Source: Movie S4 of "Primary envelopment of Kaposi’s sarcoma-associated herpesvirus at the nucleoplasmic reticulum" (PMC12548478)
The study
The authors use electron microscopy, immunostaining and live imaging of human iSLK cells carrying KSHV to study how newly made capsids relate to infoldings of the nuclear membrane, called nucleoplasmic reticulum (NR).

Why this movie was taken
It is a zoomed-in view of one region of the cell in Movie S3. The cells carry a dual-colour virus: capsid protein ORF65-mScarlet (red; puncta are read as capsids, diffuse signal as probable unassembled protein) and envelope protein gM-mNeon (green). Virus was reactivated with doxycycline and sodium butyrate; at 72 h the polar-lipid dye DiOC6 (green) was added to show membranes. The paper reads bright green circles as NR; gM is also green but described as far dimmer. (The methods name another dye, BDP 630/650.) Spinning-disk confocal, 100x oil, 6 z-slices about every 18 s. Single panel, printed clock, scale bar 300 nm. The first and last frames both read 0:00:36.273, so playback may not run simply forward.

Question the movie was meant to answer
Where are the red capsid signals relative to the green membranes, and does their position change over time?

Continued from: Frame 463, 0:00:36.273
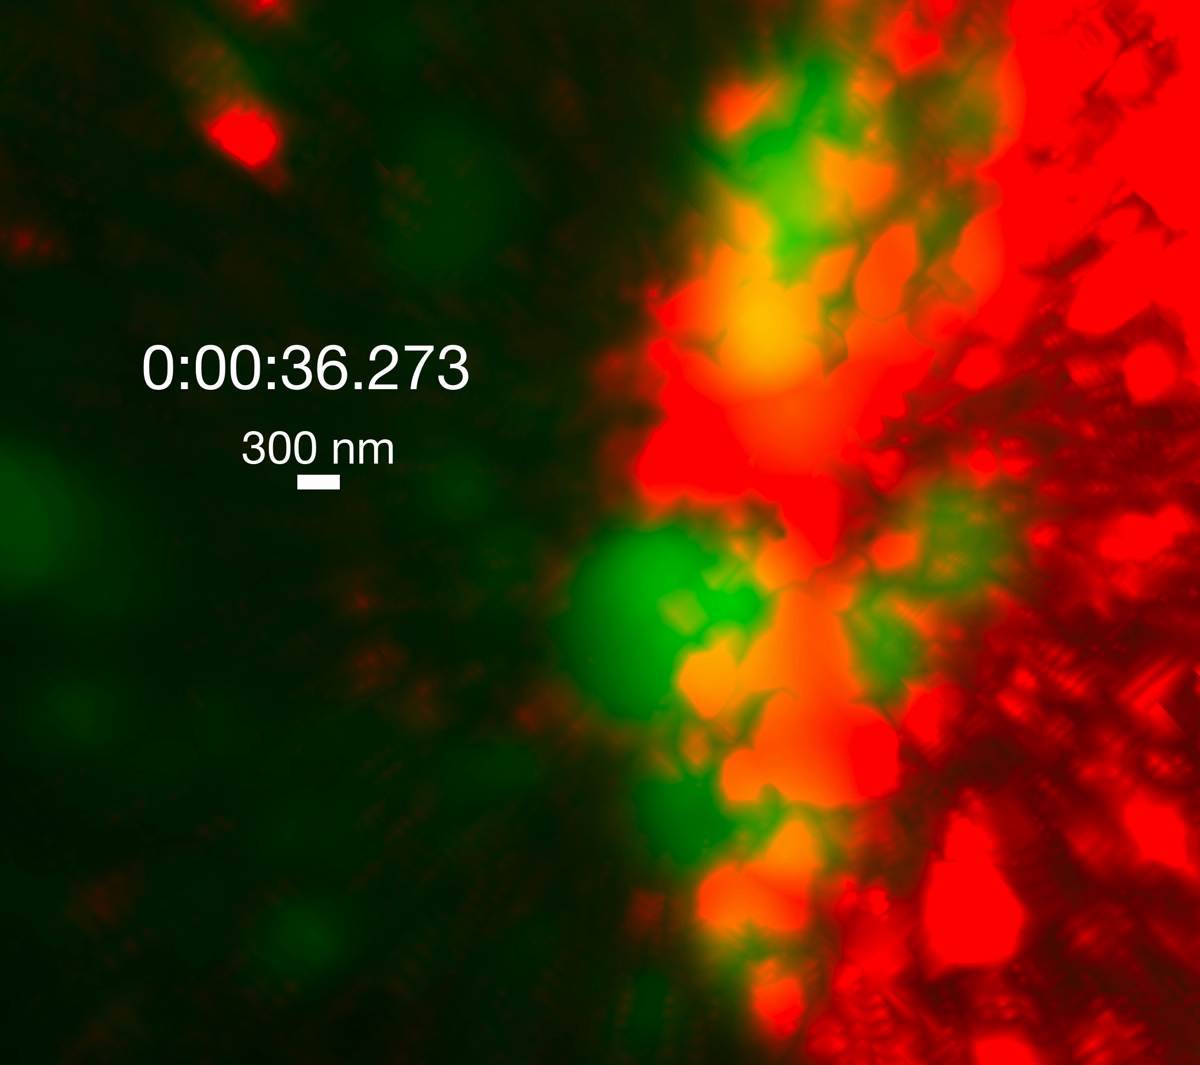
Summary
This iSLK cell, 72 h after KSHV reactivation, contains abundant capsid protein. Herpesvirus capsids assemble in the nucleus and normally leave by budding through the inner nuclear membrane, so infoldings of the nuclear envelope (NR) could offer exit membrane deeper inside. The movie holds two time points, 18.136 and 36.273 s, alternates between them several times, and ends with a long hold on the later one. The repeats are playback, not repeated motion.

ORF65 fills the nucleus and is sparse in the cytoplasm. DiOC6-stained membrane bodies, the best separated about 1.3 to 1.5 µm across, lie along the nuclear edge with ORF65 abutting or overlapping them. Two dimmer membrane patches inside the nucleus are also touched by ORF65. Between the time points all these membranes shift the same way, by roughly 0.35 to 0.95 µm, and two neighbours come closer. The nucleus as a whole moves at the same time in the wider view of this cell. ORF65 changes its pattern over the separate body, but budding, enclosure and export are not shown.

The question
On position, the movie shows ORF65 beside or overlapping bright membranes along the nuclear edge at both times, including the nucleus-facing side and one flank of the separate body and nearly the full width of another. Some ORF65 has no bright membrane beside it, so the association is probably not exclusive. Capsids cannot be placed inside or outside NR: saturation, blur, overlap in depth and loss of weak membrane signal where ORF65 is strong hide that, and dim gM shares the dye's channel.

On change, positions do differ over 18 s, but most of the shift is shared movement of nucleus and membranes. The clearest local change is at the separate body, where a bright ORF65 cluster about 0.7 by 0.9 µm gives way to a smaller cluster and a weak patch. Capsids leaving, the body turning, or a change in depth would all fit. Two time points cannot give dwell time or a direction of travel, and the final hold is not evidence of docking.

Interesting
1. The separate membrane body looks filled, not rimmed. A hollow infolding this wide might show a brighter edge, so it could be packed membrane, an infolding cut near its top, or another organelle. Lipid droplets can form within NR in hepatocytes (PMC9243388). My confidence in the appearance is moderate, and in its identity low. Lamin and inner nuclear membrane markers, with lipid-droplet and mitochondrial controls and correlative electron microscopy, would test it.

2. The ORF65 cluster over that body changes within 18 s. It could be capsids moving off an infolding, but nuclear capsids of herpes simplex virus move by diffusion at about 0.05 to 0.09 µm²/s (PMC8673650), so if KSHV capsids do likewise, different capsids could occupy the same place in successive images. My confidence in the change is high, in its cause low. Subsecond, unsaturated imaging with a nuclear landmark to remove whole-nucleus movement would separate these.

3. The cytoplasmic ORF65 focus, about 0.5 µm wide, lies near a faint haze of membrane and ORF65 and about 1 µm from a second focus. A focus is also present at 18.136 s, and about 0.8 µm separates the two positions, in a direction close to that of the nuclear shift; whether it is the same one is uncertain. It could be exported capsids near a site of final envelopment, or an aggregate. Viral DNA labelling, gM in a separate channel and tracking would distinguish these.

